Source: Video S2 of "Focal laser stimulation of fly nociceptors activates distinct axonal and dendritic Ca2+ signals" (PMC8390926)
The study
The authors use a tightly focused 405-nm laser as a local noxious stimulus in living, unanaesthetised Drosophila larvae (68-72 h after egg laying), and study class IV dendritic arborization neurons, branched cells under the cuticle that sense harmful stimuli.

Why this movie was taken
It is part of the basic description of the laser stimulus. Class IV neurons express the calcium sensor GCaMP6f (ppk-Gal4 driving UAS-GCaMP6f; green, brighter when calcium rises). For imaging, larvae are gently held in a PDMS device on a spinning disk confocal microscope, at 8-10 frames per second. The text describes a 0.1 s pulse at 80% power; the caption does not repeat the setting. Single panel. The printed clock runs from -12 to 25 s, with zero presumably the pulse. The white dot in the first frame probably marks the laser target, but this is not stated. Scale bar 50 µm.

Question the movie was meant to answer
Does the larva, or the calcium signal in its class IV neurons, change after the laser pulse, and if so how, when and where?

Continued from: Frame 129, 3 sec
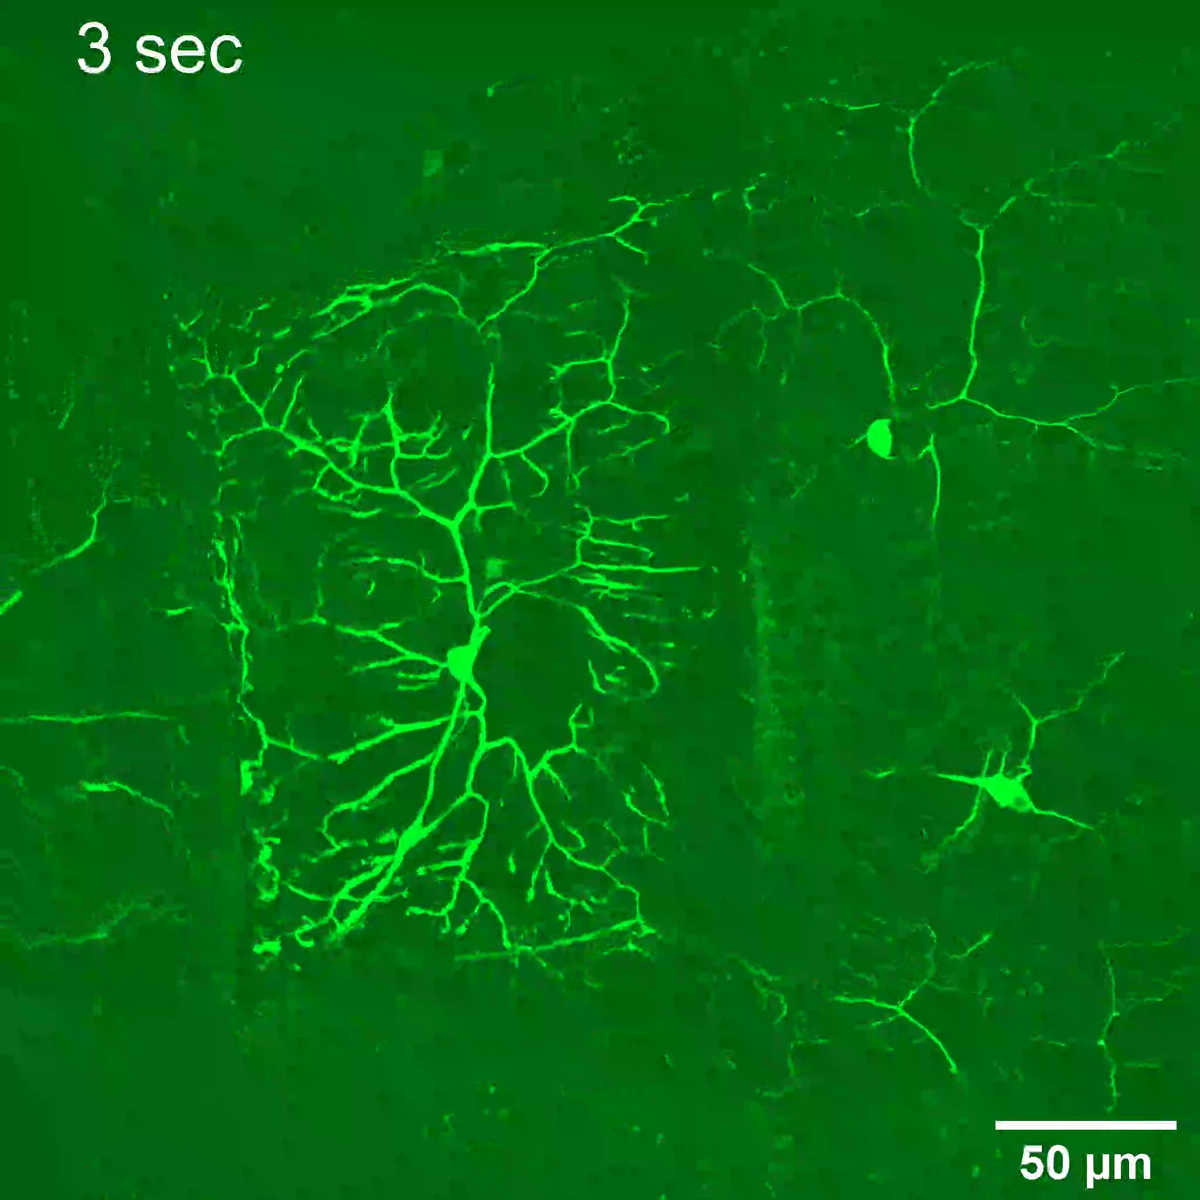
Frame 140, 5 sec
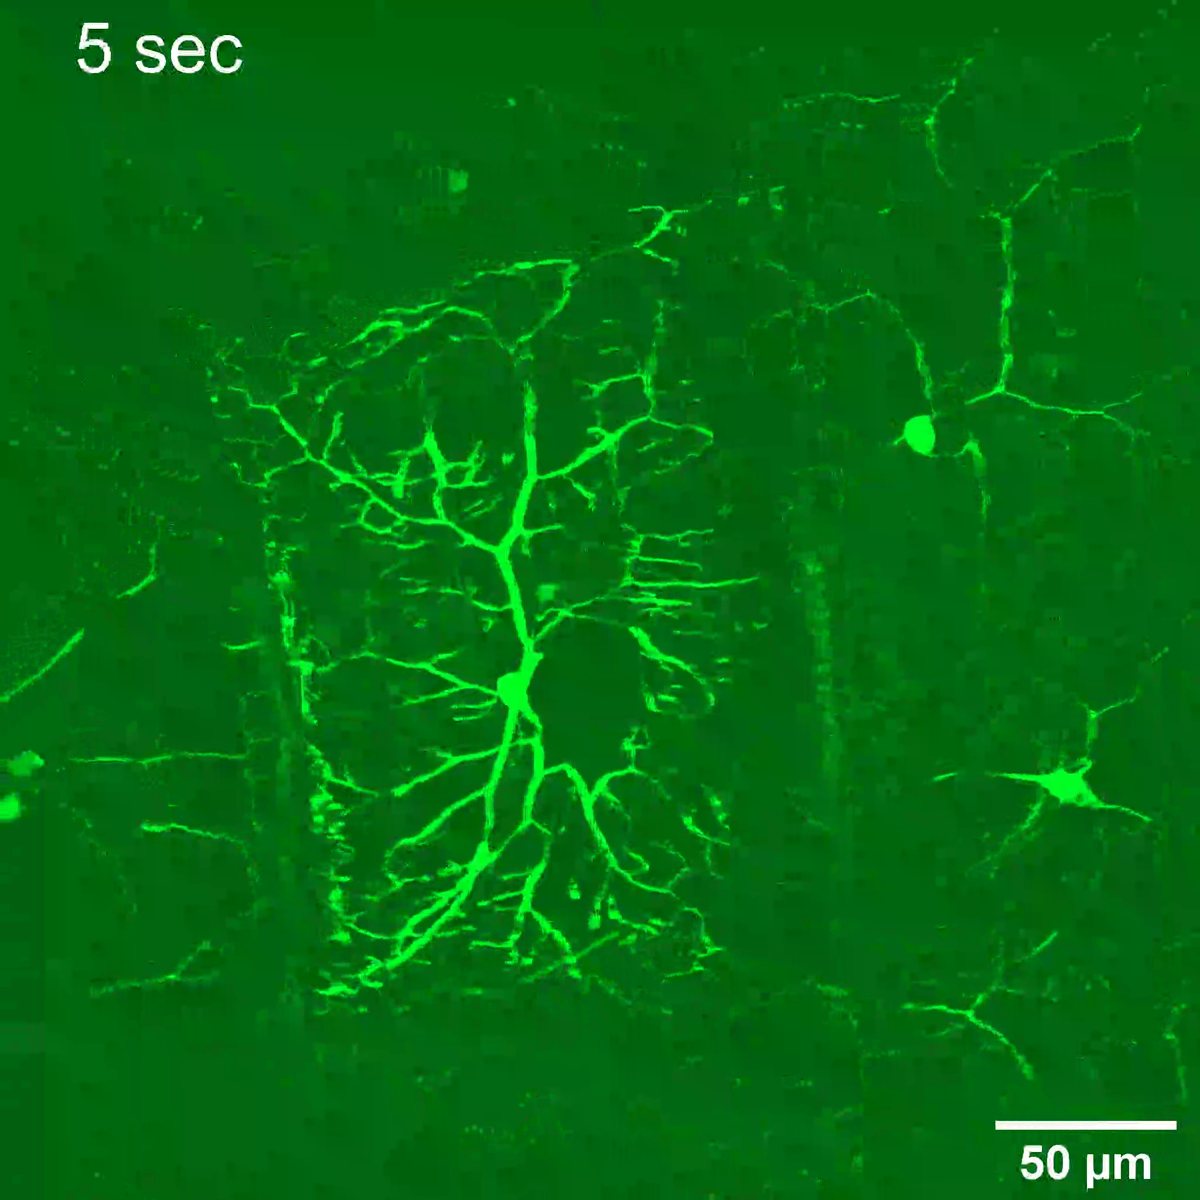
The larva's body wall keeps moving in two phases. The targeted neuron first slides slowly, about 7 µm along the bands relative to the cells beyond the far band, continuing the shear. During roughly the last half second, this neuron and those neighbours move about 9-12 µm together across the bands, with little change in spacing. The close pair comes back into view about 140 µm from the central soma, near the spacing implied by the earlier strain estimates. Shared motion with recovering spacing suits relaxation or elastic recoil better than renewed local contraction, though a distant muscle could be pulling the whole patch.

GCaMP6f stays bright in the targeted neuron's soma and trunks, while the neighbours, including the returning pair, show no convincing rise. Its trunks thicken again as peripheral twigs fade, but a neighbour's trunk and soma broaden too, so movement and focus probably explain this without a second calcium influx. Just before the shared shift, with the tissue slow, the arbor was only slightly dimmer than at 3 s, so recovery is not yet established.

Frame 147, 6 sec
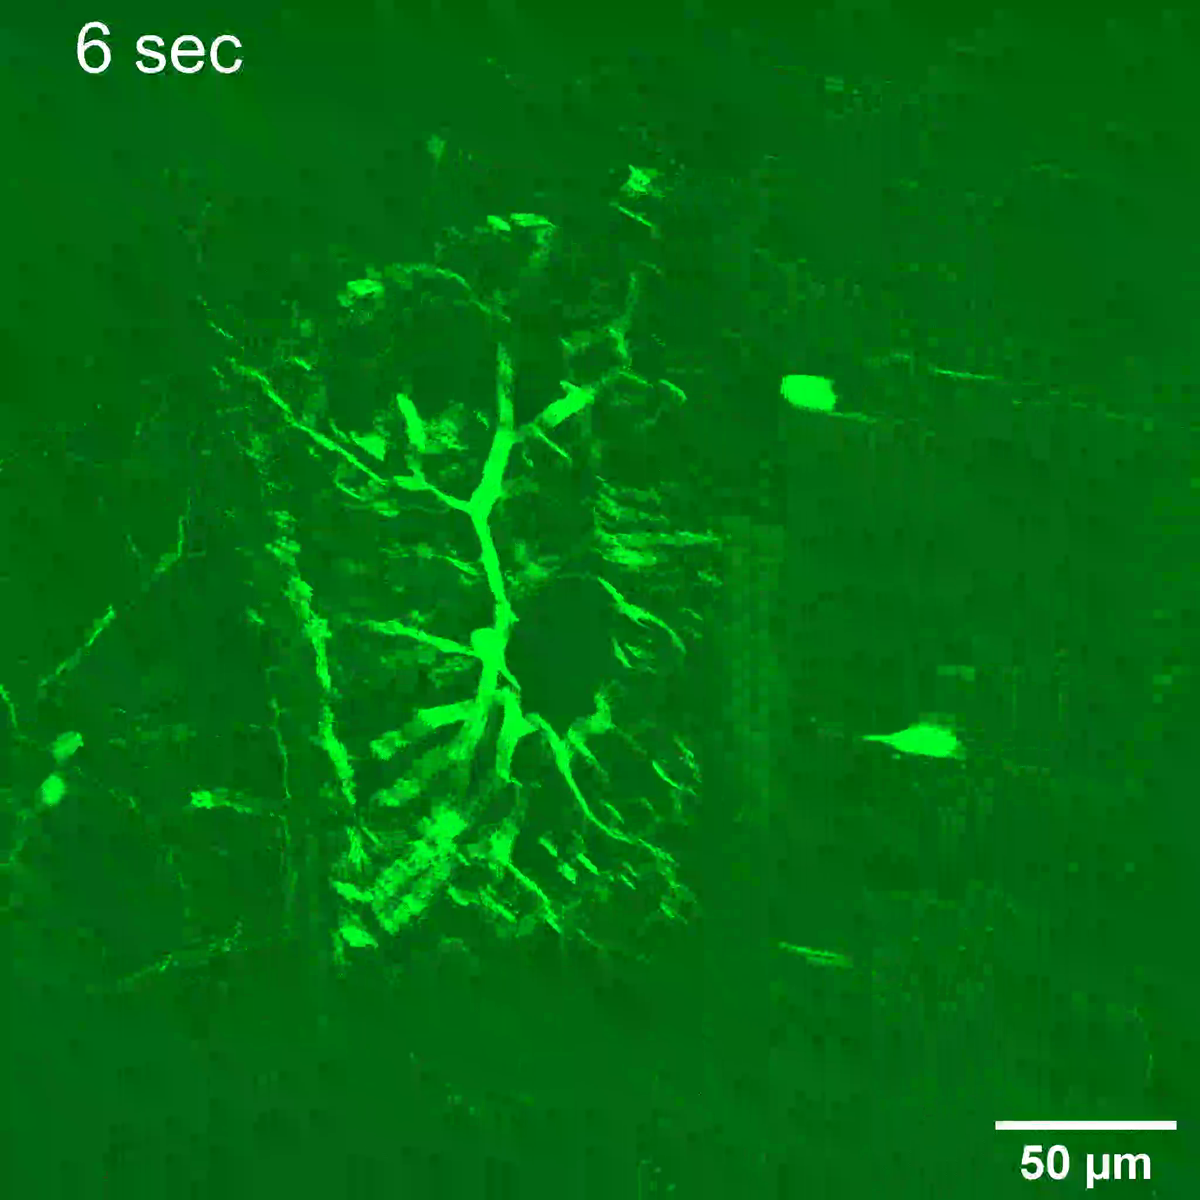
The larva's body wall shortens again, strongly and quickly, so the relaxation proposed in the last note was brief or only a prelude to this contraction. The close pair creeps about 12 µm toward the targeted neuron. Within roughly the last half second the two neurons across the far band rush 30-40 µm toward it, and the targeted cell itself moves about 14 µm, mostly along the bands. Spacing on both sides begins to fall together at about 5.6 s, then the far side pulls ahead, ending about 15-20% shorter against about 12% on the pair's side. Shortening of neighbouring regions by unequal amounts suggests segmental muscles recruited to different degrees or in close succession, as in a crawling-like wave or an escape effort against restraint, but one contraction cannot separate these.

GCaMP6f stays bright in the targeted neuron. Its trunks broaden and its twigs blur as the tissue moves and leaves focus, while neighbouring somata look elongated. These changes therefore establish neither new calcium entry nor recovery, and the neighbours show no convincing activation.

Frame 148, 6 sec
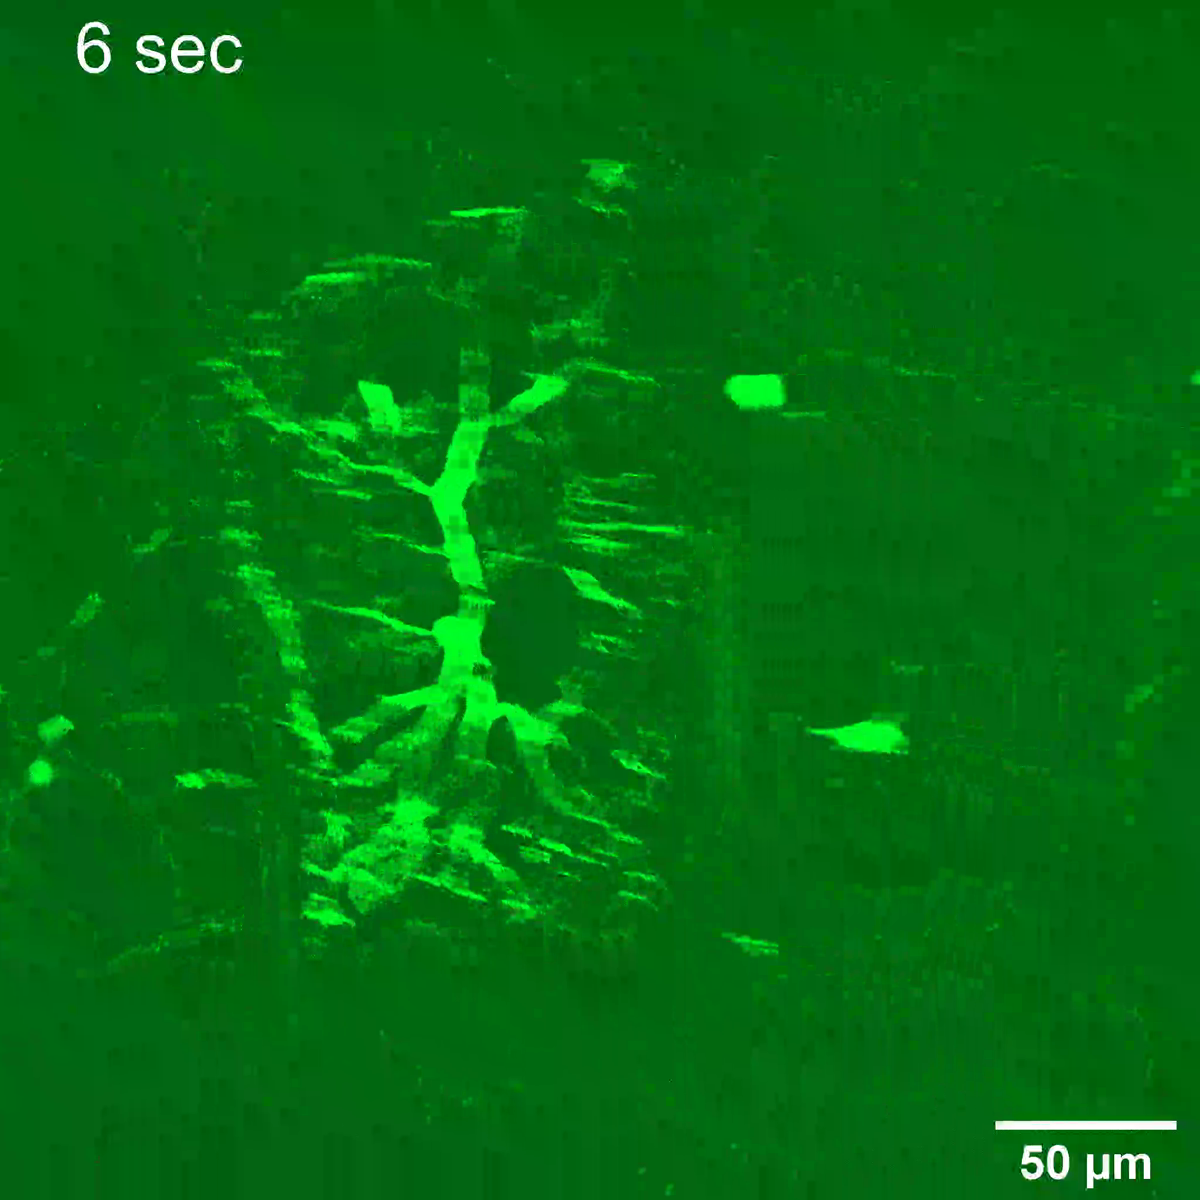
The larva's contraction continues within the same second, and now hauls the whole patch across the bands toward the close pair's side. The two neurons across the far band travel about 15 µm and the targeted cell about 9 µm, while the pair moves only about 5 µm, mostly along the bands. Body wall therefore shortens by a further 6% or so on the far side and 4% on the pair's side, drawing more arbor into view beyond the far cells. This graded movement suits active muscle shortening in more than one segment better than rigid sliding. It could be part of a crawling-like wave or a restrained escape effort.

GCaMP6f remains bright in the targeted neuron's soma and trunks, more than 5 s after the presumed pulse. Trunks lying across the movement widen while twigs aligned with it stay thin, so motion blur explains the thickening without swelling or new calcium entry. Neighbours show no convincing activation.

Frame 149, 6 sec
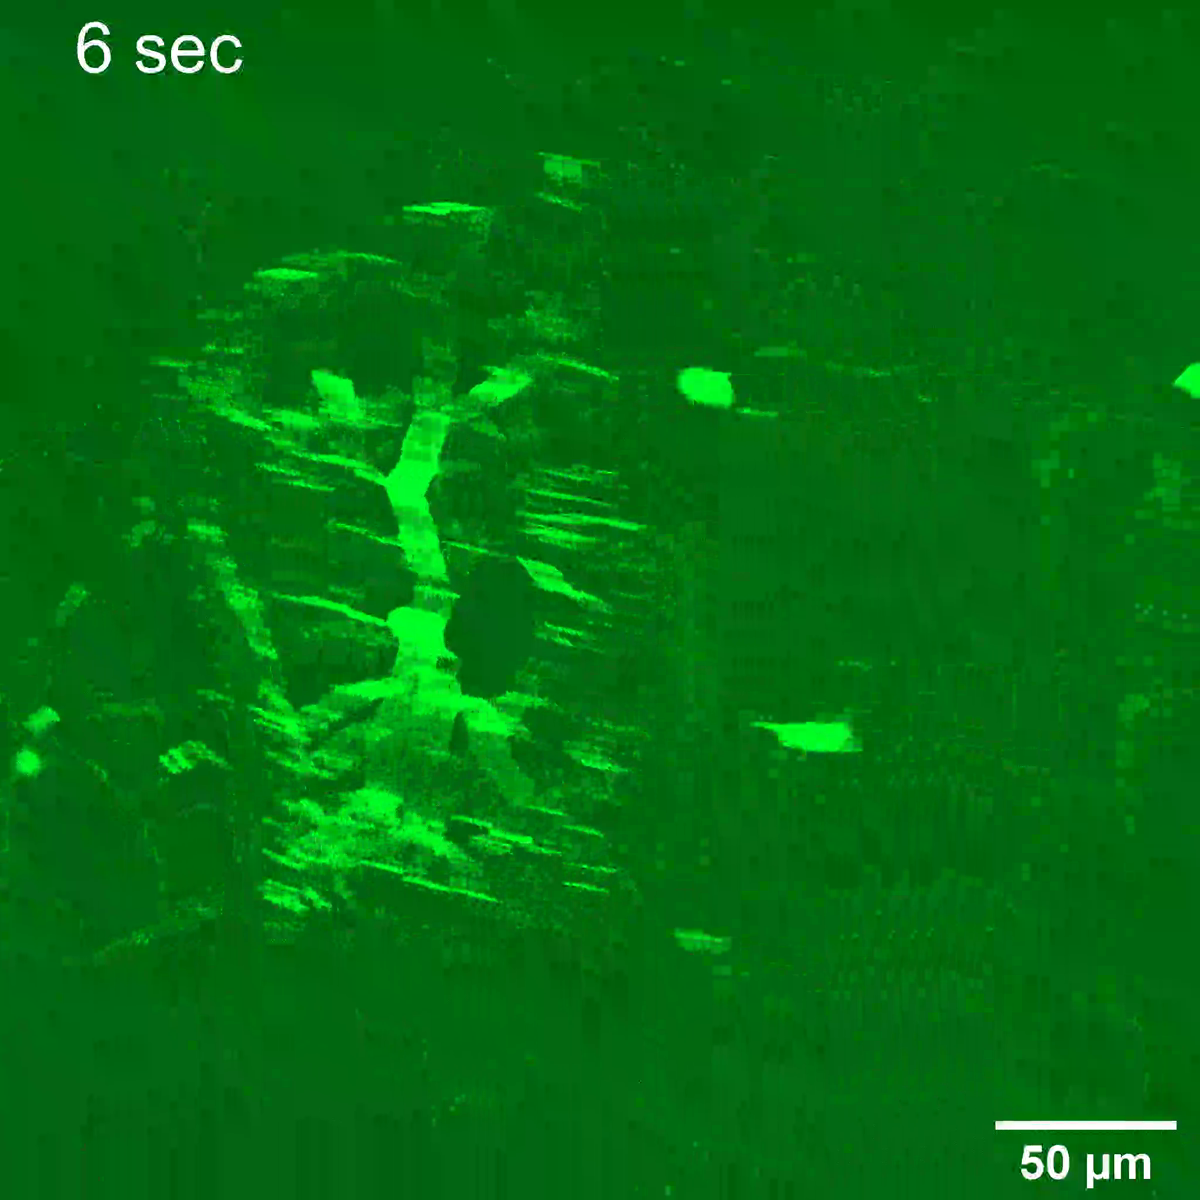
The larva's contraction is still hauling body wall toward the close pair's side, and the strongest shortening has now shifted there too. The two neurons across the far band travel about 14-15 µm and the targeted cell about 11 µm, while the pair moves only about 4 µm the same way. Spacing therefore falls by about 6% on the pair's side but 3-4% on the far side, reversing the previous balance. The pair now sits about 111 µm from the targeted soma, roughly a fifth closer than at 5 s. Strongest shortening that moves from the far side toward the pair suggests a muscle wave travelling that way, but both sides began to shorten together, so uneven contraction of the whole patch remains possible.

Another soma enters beyond the far cells, so at least one further segment or territory is probably being drawn along. GCaMP6f stays bright in the targeted neuron, whose trunks are again widened by motion; neighbours show no convincing calcium rise.

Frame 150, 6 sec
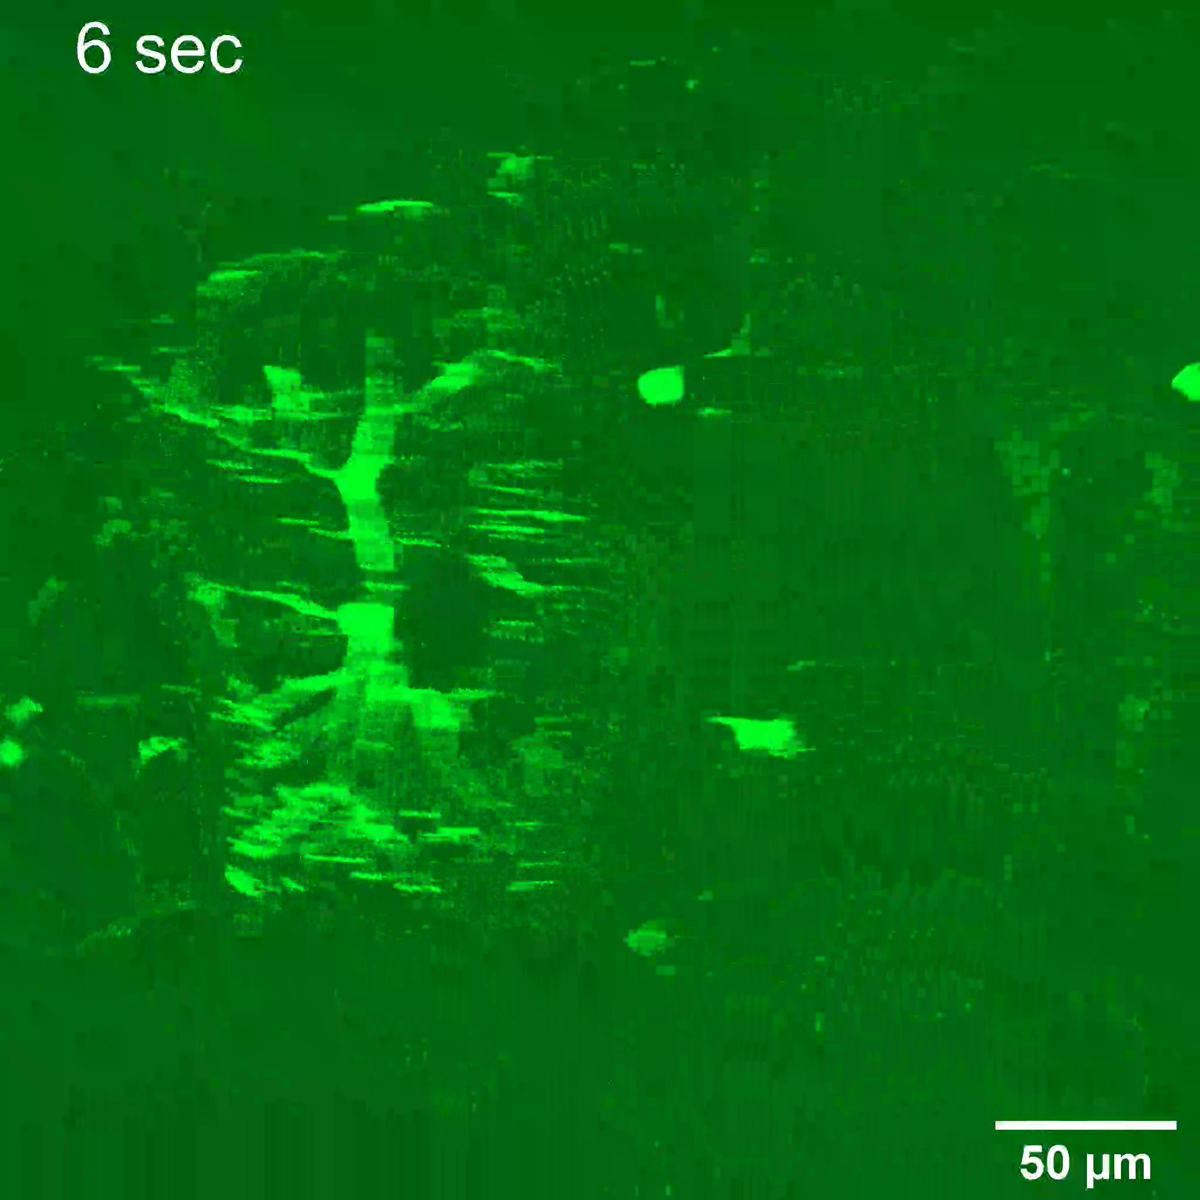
The larva's contraction now looks more like a muscle wave travelling toward the close pair's side: tissue there keeps shortening, the far side has stopped, and body wall beyond the far cells probably stretches. The targeted neuron moves about 14 µm toward the pair while the pair moves only about 5 µm the same way, so their spacing falls by roughly 8%. The two far neurons move about 12-13 µm, nearly in step with the targeted cell, so that spacing holds or lengthens by about 1%. The newly entered soma behind them shifts only about 1 µm, although it is cut by the field edge. Muscle there may be relaxing as segments ahead shorten, as in crawling, but a local pull on passive tissue could also stretch it.

GCaMP6f remains bright in the targeted neuron's soma and trunks. Processes lying across the motion smear while aligned twigs stay sharp, so fading lower branches do not show recovery. Neighbours show no convincing calcium rise.

